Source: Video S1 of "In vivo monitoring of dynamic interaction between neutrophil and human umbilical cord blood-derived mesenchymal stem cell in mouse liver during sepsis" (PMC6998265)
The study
The authors give mice human umbilical cord blood-derived mesenchymal stem cells or saline intravenously, inject lipopolysaccharide (LPS) 24 h later to model sepsis, and image the liver of living, anaesthetised mice by two-photon microscopy about 6 h after that.

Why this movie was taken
It is the control condition (saline followed by saline; no stem cells, no LPS), for comparison with the treated conditions. The mouse is LysM-GFP+/−: green is endogenous GFP, used here to mark neutrophils. Red is Texas Red-dextran, which labels the hepatic microvasculature. Single panel. The methods give image stacks 40 µm deep at 1 µm steps, taken every 60 s. The printed clock runs from 00:00:00 to 00:30:00, read as 30 min over 31 frames. Scale bar 30 µm.

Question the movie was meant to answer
Without LPS or stem cells, how many neutrophils are in the liver, where are they relative to the vessels, and how do they behave over time?

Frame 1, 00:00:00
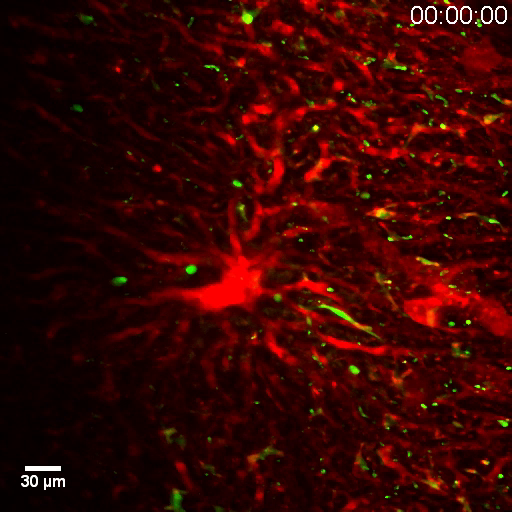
This is a resting liver lobule in a living mouse. Portal and arterial blood enters the sinusoids, slow, narrow channels between plates of hepatocytes, and drains into a central vein. The dextran-filled hub with sinusoids converging on it is probably such a vein, and the dark gaps between channels are mostly unlabelled hepatocytes. In other work, a healthy liver holds a modest pool of neutrophils that pass through or briefly pause in sinusoids, while LPS makes many lodge there. This saline control sets the baseline for number, position and movement.

The lobule is well filled with dextran, and GFP-positive cells are scattered without an obvious cluster around the hub. A handful are compact, roughly 10 µm bodies, as expected for neutrophils. Many other signals are only a few micrometres across, too small to count confidently as whole cells. LysM is also active in monocytes and macrophages, so the branched or elongated bodies, including one about 55 µm long beside the hub, may be Kupffer cells. Those that also carry dextran signal could have taken it up or simply overlie a vessel. Signal fades on one side, probably from weaker imaging, so sparse cells there may not be real scarcity. Motility cannot yet be judged.

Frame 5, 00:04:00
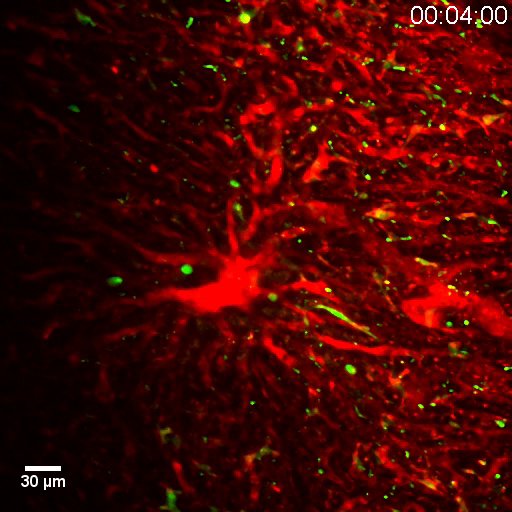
Over these four minutes the GFP-positive cells mostly hold their places. The compact bodies near the presumed central vein keep the same spacing to one another, and the lobule shifts together by only about 2–4 µm, so this is tissue motion, not migration. For comparison, neutrophils crawling in inflamed muscle venules average about 10 µm per minute (PMC4007766), which would show clearly here. The compact cells are therefore probably paused or adherent, but cells carried by blood flow would cross the field between one-minute samples and be missed.

The branched and elongated bodies also stay put, which fits resident Kupffer cells but does not identify them, since the compact cells are equally still. One faint round GFP-positive body fades in, in place, in the dim tissue on the side of the vein where signal is weak. A slow change of depth would bring a cell into view this way, and so would a cell creeping up from below the imaged stack, so it is not a clear arrival.

Dextran signal rises by about a third on the well-imaged side of the lobule, in the dark gaps as well as in the sinusoids, and more small bright spots appear. Tracer may be entering cells or spreading out of the sinusoids, though changing depth or detection could also raise it. No GFP-positive cells gather around the hub, so nothing yet suggests recruitment.

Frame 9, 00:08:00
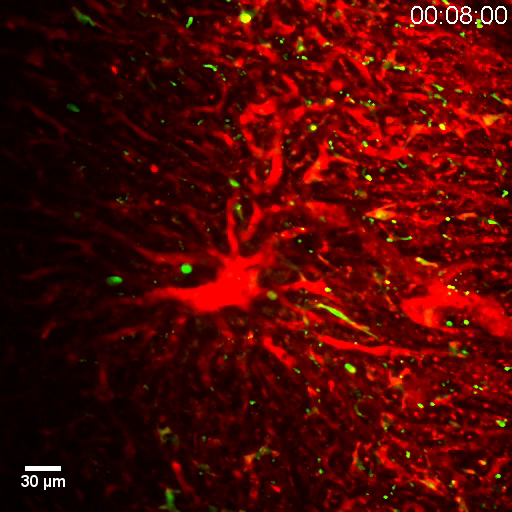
The GFP-positive cells remain in place for another four minutes, so the compact cells near the presumed central vein have now kept their positions for eight minutes. They stay rounded to oval and show no sustained change to the elongated, front-and-tail shape typical of crawling neutrophils. This supports prolonged pausing or adhesion, although stillness alone cannot prove that they are neutrophils.

The many tiny GFP-channel signals also persist with the same arrangement, which argues against both random noise and cells passing in the blood. They may be parts of resident macrophages or autofluorescent granules, so counting each one as a neutrophil would probably inflate the baseline.

Dextran is still accumulating in the image: its signal on the well-imaged side is now about one and a half times the starting level, and small dextran-bright spots have increased by roughly two thirds. These spots hold still, as tracer taken into endothelial or Kupffer cells would, and cultured liver sinusoidal endothelial cells do take up dextran (PMC12895045). The dimmest gaps between channels brighten too, so some escape of tracer, or light from another depth, cannot be excluded. GFP signal stays nearly level, so overall brightening of both channels is unlikely. No cluster forms, so there is still no visible recruitment.

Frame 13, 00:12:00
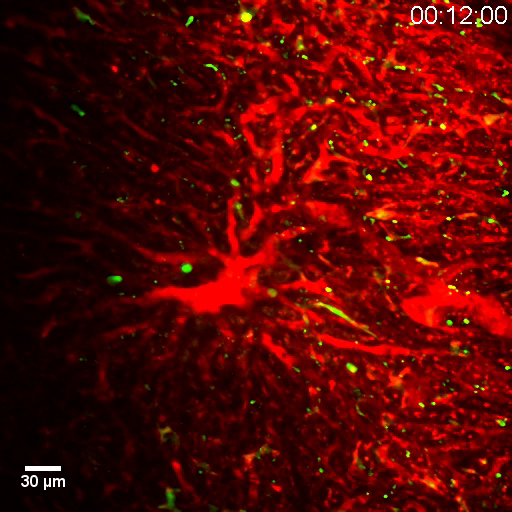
One GFP-positive cell, in the dimmer tissue away from the hub, now switches from resting to active protrusion. It keeps its smooth oval shape until about 10:00, its tip only sharpening, then pushes a small bright lobe out of the end facing roughly toward the presumed central vein. By 12:00 the lobe has grown and a narrow waist joins it to the dimmer rear, which has barely moved. Its length rises from about 9 to 13 µm, and its centre shifts about 4 µm in those two minutes relative to its neighbours. This is what actin-driven protrusion at one pole would produce, and the waist could mean that the cell is squeezing through a constriction. The burst, about 2 µm per minute, is slow for a crawling neutrophil. A depth shift exposing another part of the cell could also contribute, so continued displacement is needed to call it crawling.

The compact cells beside the hub stay put, now for twelve minutes, as do the long branched bodies and most of the tiny signals. The pale round body that faded in earlier keeps brightening without moving, while another pale one right beside the hub stays in place. Sinusoids remain filled, and the neutrophil baseline still looks sparse and nearly stationary, without clustering.

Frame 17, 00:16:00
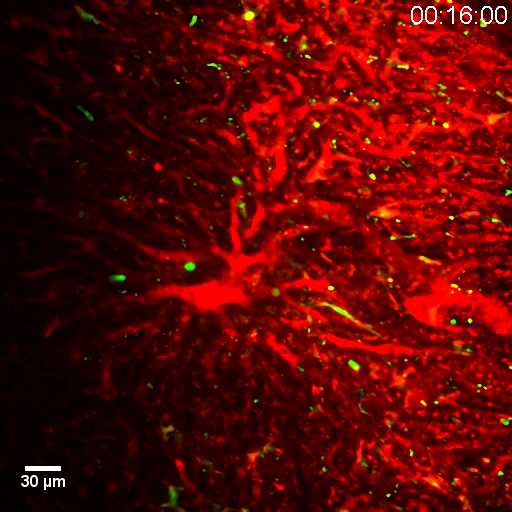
The cell that sent out a front lobe earlier, in the dimmer tissue, now appears to be crawling. It advances about another 5 µm relative to its neighbours in the same direction, and it stretches from roughly 13 to 18 µm because its leading end moves farther than its rear. Its contents pass forward through the waist, so the front portion grows while the rear thins. This is what actin-driven protrusion followed by slower rear retraction would produce, and it makes the depth-shift explanation less likely. At just over 1 µm per minute, it is probably a neutrophil patrolling slowly along a sinusoid, though a LysM-expressing monocyte would look similar.

Its movement is solitary. The compact cells beside the presumed central vein keep their spacing to within about a micrometre, and the long body next to the hub keeps its shape, so no shared signal seems to be drawing cells in. The vein's dextran-filled profile dims abruptly at the join between its two parts at 14:00, in the same minute that the whole lobule jumps by about 2 µm. That coincidence points to a change of imaged depth rather than constriction, and nearby sinusoids stay filled.

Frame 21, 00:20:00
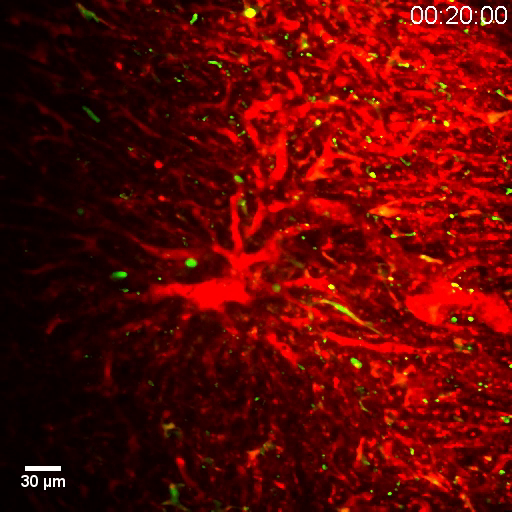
The crawling GFP-positive cell in the dimmer tissue keeps going: its centre moves about another 5 µm relative to its neighbours, still roughly toward the presumed central vein and still at a little over 1 µm per minute. Its rear now follows by about 4 µm, so the body gains little length, reaching about 18 µm, and its pinched waist evens out into a slender rod. Earlier the front led and the rear lagged. Rear retraction, probably driven by actomyosin contraction, now nearly matches protrusion at the front. Some 14 µm of travel in one direction over 12 minutes makes true migration convincing. A sinusoid could be guiding this straight path, but no clearly filled channel is visible around the cell.

The compact cells beside the vein hold position for a twentieth minute, and the long body next to it also stays put. With no second cell mobilised, no cluster and sinusoids still filled, this resting liver shows isolated crawling rather than coordinated recruitment.

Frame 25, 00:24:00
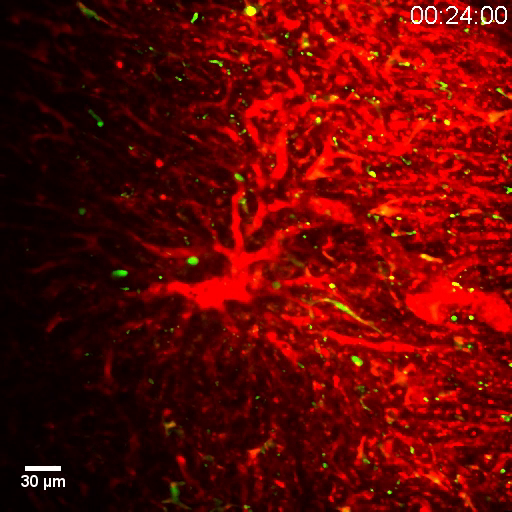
The crawling GFP-positive cell changes how it moves. By the end of the interval its bulk sits in a bright, compact head about 5 µm across, trailing a thin, dim tail, where before it was an even rod. The front gains about 5 µm relative to its neighbours, still toward the presumed central vein, and the tail end about 6 µm, so the cell keeps its pace but no longer lengthens. Such a shape could arise if actomyosin contraction at the rear pushes cytoplasm forward, or if the cell is squeezing through a narrow channel. Part of the cell may also have left the imaged depth, since the head alone is small for a neutrophil body.

The compact cells beside the vein remain in place at 24 minutes, with no cluster forming. The vein's two parts look more broadly joined again, and this reversal favours a depth shift over constriction as the cause of the earlier narrowing.

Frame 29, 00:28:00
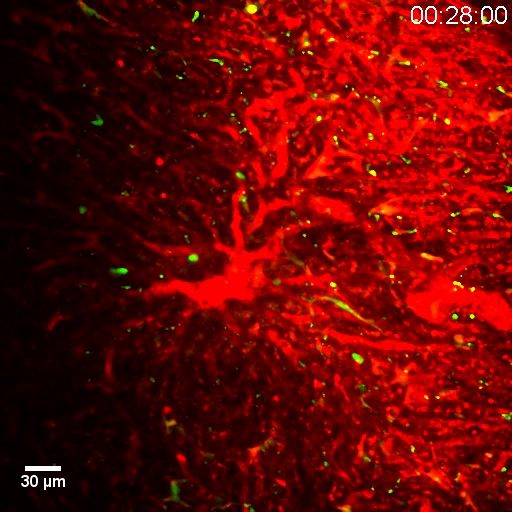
The crawling GFP-positive cell stops advancing and folds up. Its head broadens first: within two minutes it swells sideways and sends a lobe back beside the tail, so the cell looks hooked. Only then does the thin tail shorten to a stub, leaving a notch between stub and lobe. The cell shrinks from roughly 18 µm long to a compact shape about 10 µm across, while its front gains almost nothing relative to neighbouring cells. Forward protrusion has evidently ended while the rear is still being pulled in, probably by actomyosin contraction. The backward lobe may mean that actin assembly is no longer confined to the old leading edge, as in other migrating leukocytes that pause and re-orient, but no new direction is established yet. The broader body also suggests that the small head seen earlier was only part of the cell, although a depth change could contribute.

The compact cells beside the presumed central vein still hold their places at 28 minutes. No cluster forms and the sinusoids remain filled, so in this resting liver even the one obvious crawler moves intermittently.

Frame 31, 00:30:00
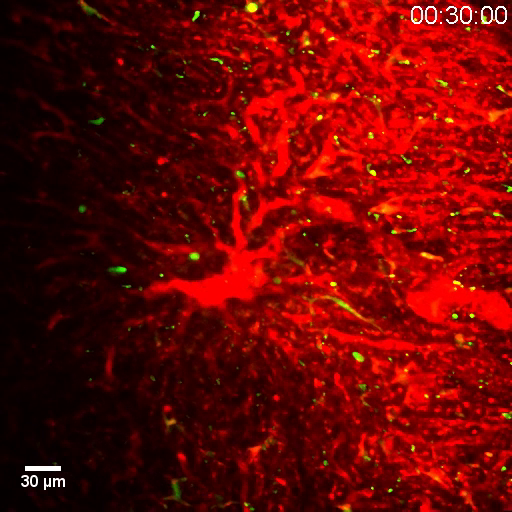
The GFP-positive crawler re-elongates without travelling, so it is reorganising its shape rather than resuming migration. Its old tail stub draws in and blends into the body by the end, while the backward lobe persists and lengthens into one end of a new axis. The result is a flatter body about 13–15 µm long, with a dim tapering lobe at one end and the remains of the tail side at the other, and its centre moves no more than about a micrometre relative to neighbouring cells. Actin protrusion is probably extending it along this axis, but neither end clearly leads, and one frame of this shape cannot show where it will go. A small depth change could also contribute.

The compact cells beside the presumed central vein have now held their places for 30 minutes to within a few micrometres, although the oval one lengthens slightly on its side away from the vein, and the long neighbouring body persists. The pale round body that faded in early is now a distinct cell-like spot about 5 µm across, while another beside the hub has faded to a remnant. Such opposite changes without travel fit a slow depth shift better than one cell arriving and another leaving.

With no cluster, the control baseline is sparse, mostly stationary GFP-positive cells and one obvious slow, intermittent crawler. One-minute sampling still misses cells carried by flow, and GFP alone cannot separate neutrophils from other LysM-expressing cells, so an exact neutrophil count would be unsafe.

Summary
Blood percolates through sinusoids between hepatocyte plates and drains toward a dextran-filled hub, probably a central vein. From 00:00 to 30:00, most GFP-positive cells hold their places while the lobule drifts as a whole. Compact bodies near the vein stay within a few micrometres of their neighbours, and branched or elongated bodies, perhaps Kupffer cells, also persist.

One cell behaves differently. It rests as an oval until about 10:00, pushes out a front lobe, then crawls roughly toward the vein at 1–2 µm/min, covering about 20 µm by 24:00. It stretches, then concentrates its bulk at the front, probably through actin protrusion and rear contraction. It stops, folds a lobe back beside its shrinking tail by 28:00, and by 30:00 lies along a new axis. No cluster forms.

The hub's two parts dim apart at 14:00, in the minute the tissue jumps, and rejoin by 24:00, so a depth shift is likelier than constriction. Dextran signal on the well-imaged side roughly doubles over the movie.

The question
The movie answers this partly. At 00:00, roughly 6–10 compact bodies are plausible neutrophils in a field about 430 µm wide. The many tiny spots make an exact count unsafe, and LysM-GFP also marks monocytes and macrophages. The companion LPS-only movie shows about 100 bodies of whole-cell size in a similar field, against fewer than 20 here, branched and elongated bodies included. The stem-cell-only movie resembles this one, with the same tiny, fixed spots, so those spots do not depend on LPS.

The candidates are scattered near the vein and among sinusoids. Several appear in dextran-poor gaps, but overlapping depths cannot show whether they are inside vessels.

Behaviour is clearest: 00:00, 16:00 and 30:00 show most of them stationary, and 10:00–30:00 show one crawling and then pausing. No accumulation is visible. One round body fades into view from about 02:00 while another beside the hub fades out, both without travelling, which suggests changing depth rather than arrival and departure. One-minute sampling misses flowing cells.

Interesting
1. The crawler stops, folds and lengthens along a new axis (24:00–30:00). It may be re-orienting during patrol. I am confident it moved and stopped, but unsure of its identity and of any turn. In the stem-cell-only movie, also without LPS, a GFP-positive cell stays put for about 20 minutes and then elongates and crawls, so pausing and crawling may be ordinary here. Ly6G labelling, a vessel-wall marker and longer, faster three-dimensional tracking would test this.

2. Dextran signal rises in two ways. Small fixed bright spots increase by about two thirds by 08:00 and then level off, while the dark gaps keep filling, reaching nearly three times their starting signal by 30:00. Endothelial or Kupffer cells may take up tracer first, with diffuse spread or leakage adding to it; cultured liver sinusoidal endothelial cells do take up dextran (PMC12895045). The rise is clear but the cause is uncertain, since depth drift or altered dextran-channel gain could contribute. GFP stays nearly level, so overall brightening of both channels is unlikely. Co-labelling for F4/80 and CD31, fixed gain and single-plane analysis would separate these.

3. Two small GFP-positive spots, about 5 µm across, beside a second large vessel keep a constant 14 µm spacing while dextran steadily fills the dark area around them. They could be adherent leukocytes or fixed macrophage parts overlying it. Confidence is low, because a depth shift could bring lumen into view. Orthogonal sections with Ly6G and F4/80 labelling would place and identify them.

